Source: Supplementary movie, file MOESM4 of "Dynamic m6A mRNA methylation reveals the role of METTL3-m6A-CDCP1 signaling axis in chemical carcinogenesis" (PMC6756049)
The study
The authors profile m6A, a chemical mark on mRNA, in human epithelial cells transformed by chemical carcinogens, and test what the m6A methyltransferase METTL3 and the membrane protein CDCP1 do in bladder epithelial and bladder cancer cells.

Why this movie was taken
It is the control in a scratch wound migration assay. SV-HUC-1 human uroepithelial cells ("Con"), apparently the control for cells overexpressing METTL3 or CDCP1, were grown to confluence in a 96-well plate, scratched with a pin tool and imaged in an IncuCyte. Single panel, phase contrast, no fluorescent marker. The yellow and blue are coloured overlays, not stains; the paper does not explain them. Yellow probably marks the wound area scored as open, and blue the part of the original wound no longer scored as open. The printed clock runs from day 0, 0:00 to day 1, 0:00 (24 h). Methods state hourly scans, but about 49 distinct frames suggest roughly 30 min; the interval is unsure. No scale bar.

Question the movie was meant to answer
How do the edges of a scratch behave over a day in control uroepithelial cells, as a baseline for comparison with altered cells?

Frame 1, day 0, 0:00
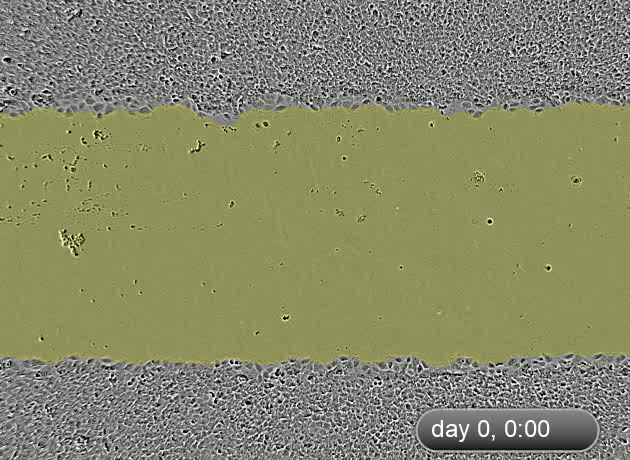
Two confluent sheets of SV-HUC-1 cells, human urothelial cells immortalised with SV40, face each other across a strip the pin has just stripped bare. In intact epithelium, cadherin junctions and crowding hold cells in place. From work in other epithelia, a scratch injures border cells and gives their neighbours a free edge. Calcium waves and EGFR/ERK signalling then spread inward, and Rac-driven actin assembly pushes out lamellipodia that grip the substrate through integrins. Cells behind follow because junctions transmit the pull, while division can add cells over a day. This control will show how fast and how cohesively unaltered cells advance, the baseline for judging METT​L3 or CDCP1.

The wound is still essentially fully open: the area scored as open spans almost the whole gap, and both margins are continuous and nearly straight. Behind them the cells are small and tightly packed, but those in the first row or so look broader and flatter, with a few low lobes bulging into the gap. These cells have probably begun spreading in the interval between scratching and the first scan. Clumps and rows of small fragments aligned with the scratch are probably remnants of torn cells, and the isolated round bodies are probably detached or dying cells.

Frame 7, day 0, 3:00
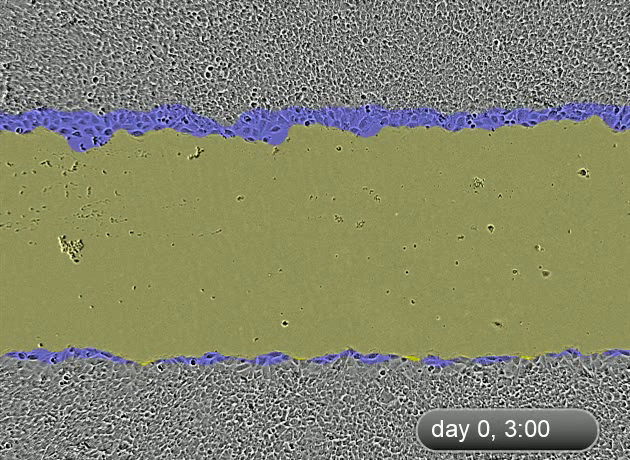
The border cells have moved from first spreading into an early, cohesive advance, and by 3 h the gap has narrowed by roughly an eighth. Along the upper edge, cells in the first two or three rows are broad and flat with visible nuclei, while those behind stay small and packed. This points to spreading and crawling into released space rather than division, which could add little in 3 h. Smooth, rounded, nucleus-poor bulges on this front are probably broad lamellae driven by Rac-dependent actin assembly. Some appear within one scan beside debris, so sudden scoring of thin lamellae or fragments may exaggerate their speed.

The lower sheet seems to retreat in the first hour, but debris shifts the same way, so this is field drift. Allowing for it, the lower front barely moves for an hour and then advances steadily, reaching about three quarters of the upper front's advance by 3 h. The lag is therefore real but small; the lower border cells may have started spreading later. Both fronts remain continuous, with no cells clearly breaking away, consistent with intact junctions.

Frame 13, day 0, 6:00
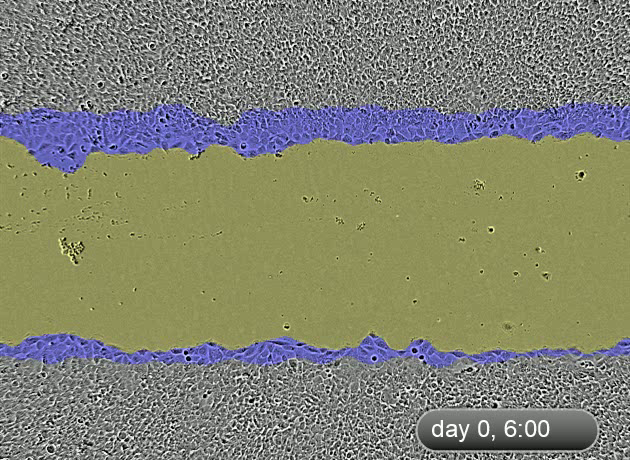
The two sheets keep advancing at about the same pace, so by 6 h roughly a fifth of the original gap is closed. That steadiness fits sustained crawling better than a brief elastic release of crowded cells. Along the upper edge, several rows now occupy the newly covered strip, broadest near the front and smaller toward the intact sheet. Spreading is therefore probably passing backward as leading cells pull on junction-linked followers.

Lobes on the front are transient. The large one at the upper left blunts by 4 h, then a narrow lobe pushes out in nearly the same place and widens, while other lobes are levelled as neighbours catch up. This suggests shifting local protrusion, probably Rac-driven, restrained by cohesion, rather than fixed leader cells. The lower front now forms its own uneven lobes; its slow stretch wavers from scan to scan, partly through drift. A few rounded cells lie in both fronts, but dividing and dying cells cannot be distinguished here.

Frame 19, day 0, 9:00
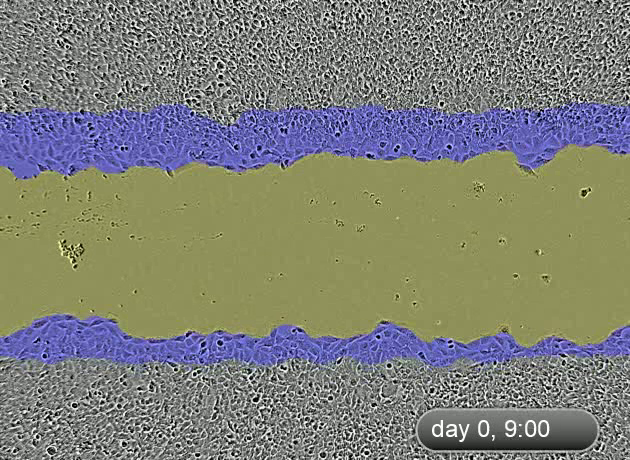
The two sheets keep closing the wound at nearly the same pace, with similar advance from each side, so by 9 h about a third of the gap is covered. Neither sheet has slowed, consistent with sustained traction and continued recruitment of followers.

Cohesion is again evening out the fronts: the large upper-left lobe barely advances while flanking cells catch up and absorb it. Part of that catch-up, a smooth, nucleus-poor patch, is scored within one scan, so a thin lamella was probably there already. A narrow lobe appears farther right along the upper front from about 7 h, its tip extending beyond the scored area. On the lower front, a broad lobe carries several cells forward together, two neighbouring lobes merge, and the formerly slow stretch now advances.

Cells are also dividing in and near the newly covered strip: on both fronts a border cell rounds up, becomes a tight pair within one scan (around 8–8.5 h), and no longer stands out as rounded by 9 h. That sequence is what mitosis looks like without a label, and it may reflect relief from crowding, although the movie does not show that divisions are commoner here. No cells clearly break away, so junctions probably still outweigh individual motility.

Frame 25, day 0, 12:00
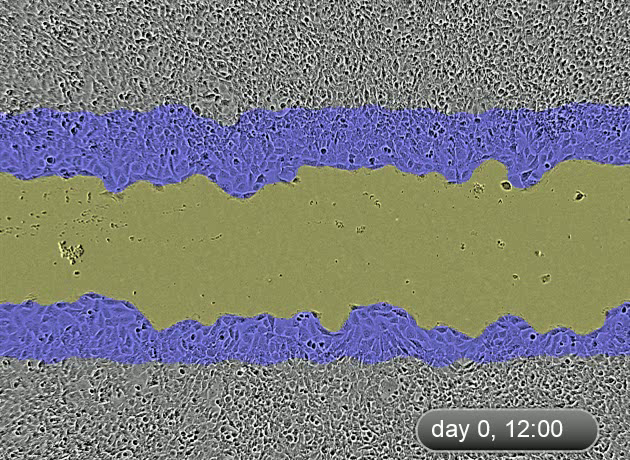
The two sheets keep crawling inward from both sides without slowing, leaving nearly half of the gap covered by 12 h; allowing for drift, the lower front gains about half as much again as the upper. Advance is now less even: lobes gain ground while some bays between them lag, so both fronts are more scalloped than at 9 h. This qualifies my earlier reading that cohesion levels the edges.

On the upper front, new multicellular lobes grow steadily, and the narrow lobe farther right widens. On the lower front, the central lobe broadens as cells behind it become elongated and fan toward its tip; the tip moves more than twice as far as the bays beside it. That alignment suggests border cells pull on followers through junctions, probably with Rac-driven protrusion at the tip and actomyosin tension behind. Similar fingers form in other epithelia, but forces are not measured here.

An isolated body in the gap elongates, stays rounded for about an hour, then puts out processes again, so it is probably a live attached cell rather than debris. Neither sheet clearly sheds cells. A rounded cell behind the central lobe becomes a pair within one scan, so division continues as the sheet moves.

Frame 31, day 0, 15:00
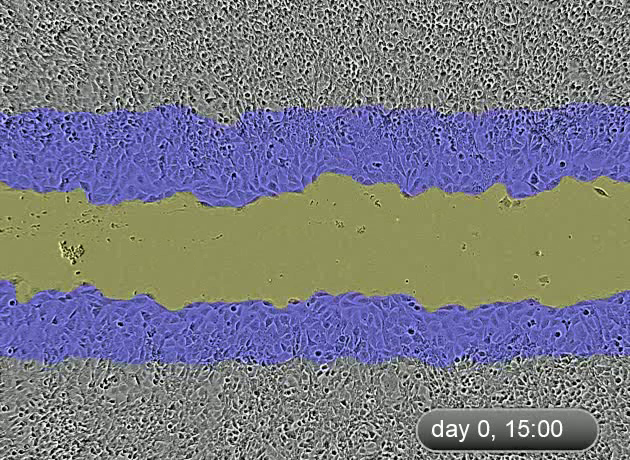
The two sheets keep closing the gap, now more by bays catching up than by lobes extending, so by 15 h nearly three fifths of the wound is covered. On the lower front the bays beside the central lobe advance more than twice as far as its tip, leaving a nearly even edge. The cells fanned toward the central lobe now look less aligned and more polygonal. The scalloping at 12 h was therefore largely transient, and my earlier view that cohesion evens the front regains support. Cells flanking a bay probably pull on its margin through junctions and perhaps a contractile actin cable, while bay cells crawl forward. Some bays are scored as closed within one scan, so thin lamellae were probably already there.

The isolated cell in the gap rounds for about an hour, then respreads into a spindle without visible daughters, supporting a live cell and giving no sign of completed division. Division does go on in the upper sheet: just behind the narrow lobe a round cell becomes a pair that then spreads apart. At that lobe's tip, a border cell that has rounded gives way by 14 h to a small round pair beside two granular, flattened bodies, which stay attached at the front. These may be daughters respreading after division, though a dying cell cannot be excluded.

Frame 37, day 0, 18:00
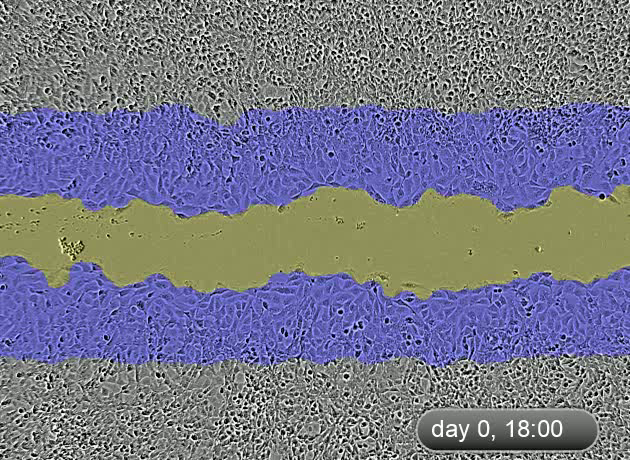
The two sheets keep crawling inward at much the same pace, so by 18 h about two thirds of the wound is covered. The lower sheet seems to gain more, but stationary debris drifts the same way; allowing for that, both advance similarly, so traction and follower recruitment are probably still sustained.

The upper front keeps its lobes and bays as it moves, while the lower front becomes scalloped again and cells behind its central lobe look elongated toward the gap. The evening at 15 h was therefore temporary: cohesion limits how far lobes lead without abolishing them. At the left end of the lower front, scoring flips between open and closed, probably because thin lamellae are hard to detect.

The isolated spindle cell meets the advancing upper sheet by about 17 h; a round body then lies there at 18 h, probably the same cell. Rounding could reflect contact, mitosis or death. The lower sheet also reaches and engulfs attached debris without its front breaking up.

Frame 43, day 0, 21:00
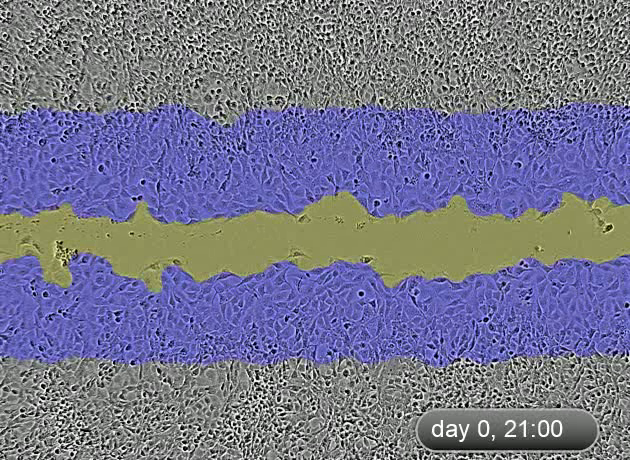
The two sheets keep crawling toward each other, and by 21 h nearly four fifths of the wound is covered. The scored advance is equal on both sides but about a fifth smaller than in the previous three hours; visible thin cells still counted as open may explain part of that. The fronts have not met, so contact inhibition between them cannot yet be acting.

The lower sheet shows its grip on the surroundings: once its border cells reach the large debris clump, they draw it back toward the sheet by roughly a cell width while other debris stays put. This is what rearward traction at the leading edge would do. A border cell on the same front rounds at 20.5 h and is a pair at 21 h, so cells divide even at the margin.

On the upper front, flanks advance while the deepest point of the central bay lags, and a shallower bay farther left narrows to a notch; weak local protrusion or an unscored thin lamella could explain either. A new notch in the lower front replaces area already scored as closed, so it is probably a missed lamella rather than retraction. The round body near the right end of the upper front moves out about two fifths of the gap's 18 h width, roughly three times as far as the front, trailed by a chain of elongated cells. It then elongates, so it is probably a live cell leading a strand.

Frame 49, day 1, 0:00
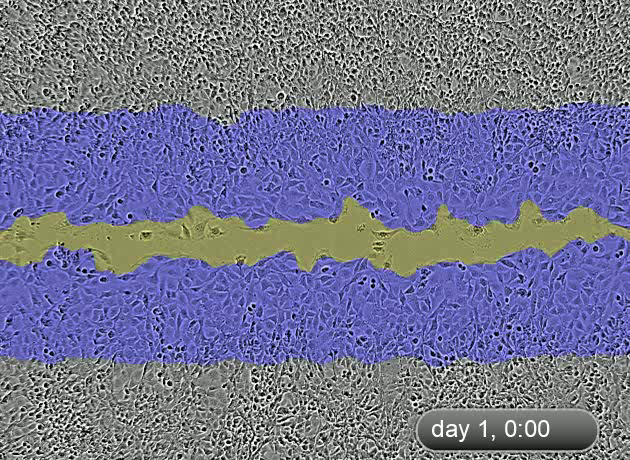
The two sheets are still advancing, and by 24 h they cover roughly five sixths of the wound, but their margins are loosening: single cells now move into the gap ahead of them. A border cell that was jutting from the lower front crawls clear of it by 21.5 h and spreads as a spindle. It rounds at 23 h, is two-lobed at 23.5 h and is two separate bodies at 24 h: a division completed out in the gap. Near the right end, the strand ahead of the upper front breaks into separate cells; its leading cell crosses to the lower sheet and rounds beside it. Junctions therefore still hold most of the border, but not every leading cell.

The scored gain is smaller than before, with the upper front credited with less than half the lower's advance. Spread cells in front of the upper edge are still counted as open, so a real slowdown is uncertain. The gap has not sealed. At its right end only a sliver separates the sheets, too little and too late to judge contact inhibition.

The notches in the lower front at the left, and a narrow one in the upper front, are scored as closed within about an hour, supporting missed thin lamellae there. On the upper front the deepest point of the central bay still lags its flanks. Further round cells in both sheets become pairs, so division accompanies the migration. As a baseline, these control cells close the wound steadily, mainly by collective migration; how much proliferation contributes is not measured.

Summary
Scratching removes a strip of SV-HUC-1 cells and gives the border cells a free edge. They spread and crawl into it, probably by Rac-driven protrusion and integrin traction, while junctions transmit the pull to cells behind. At 0 h, two nearly straight margins face each other, and only the first row or so looks flattened. By 3 h about an eighth of the gap is covered, by 6 h a fifth, with several broadened rows behind the upper front. Once field drift is allowed for, the lower sheet starts slightly later, then both advance at broadly similar rates, covering nearly half by 12 h, two thirds by 18 h and five sixths by 24 h. The fronts stay largely continuous but change shape: multicellular lobes lead at 12 h, bays largely catch up on the lower front by 15 h, and scalloping returns by 18 h. After 18 h, lower border cells drag a debris clump toward their sheet, a visible sign of traction. Between 21 and 24 h a few leading cells leave the sheets, and one divides in the gap. Round cells repeatedly become pairs within one scan from about 6 h, so division accompanies migration. The gap remains unsealed.

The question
The movie answers the descriptive question clearly for this field: control edges advance steadily, mostly cohesively and from both sides, without sealing in 24 h. The 0, 6, 12, 18 and 24 h frames show this, with the gap shrinking by roughly a fifth to a quarter of its original width every 6 h until 18 h, then by about a sixth. That final slowing is uncertain because visible upper-edge cells are still scored as open. As a baseline the answer is partial: one well gives no variability, the share of closure due to division is not measured, and forces and signalling are unmeasured. It says nothing by itself about METTL3 or CDCP1; the companion METTL3 well is scored as closed by 20 h, but that is one well against one.

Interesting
1. Multicellular lobes form and are absorbed; cells fan behind the lower central lobe at 12 h, but less so at 15 h. Leader status may be temporary and limited by how far junctions transmit force, as reported in another epithelium (PMC6110746). The shape change is clear, the mechanism a guess. Track cells with labelled nuclei and E-cadherin, then inhibit Rac or ROCK.

2. The central upper-front bay lags its flanks from 18 to 24 h. Weak local protrusion or poor substrate could explain this. I am moderately sure this lag is real; a narrower notch farther left at 21 h was scored as closed one scan later and was probably a missed thin lamella. Image actin and matrix, and ablate any edge cable.

3. Late in closure, a lower-border cell crawls free and divides within about an hour of rounding, and a strand of upper-front cells breaks up. The sequences are clear; why cohesion loosens is not. Weaker junctions, locally stronger traction or rounding for mitosis are candidates. Image E-cadherin with a nuclear label, and measure EdU against distance from the edge, with and without a division blocker.

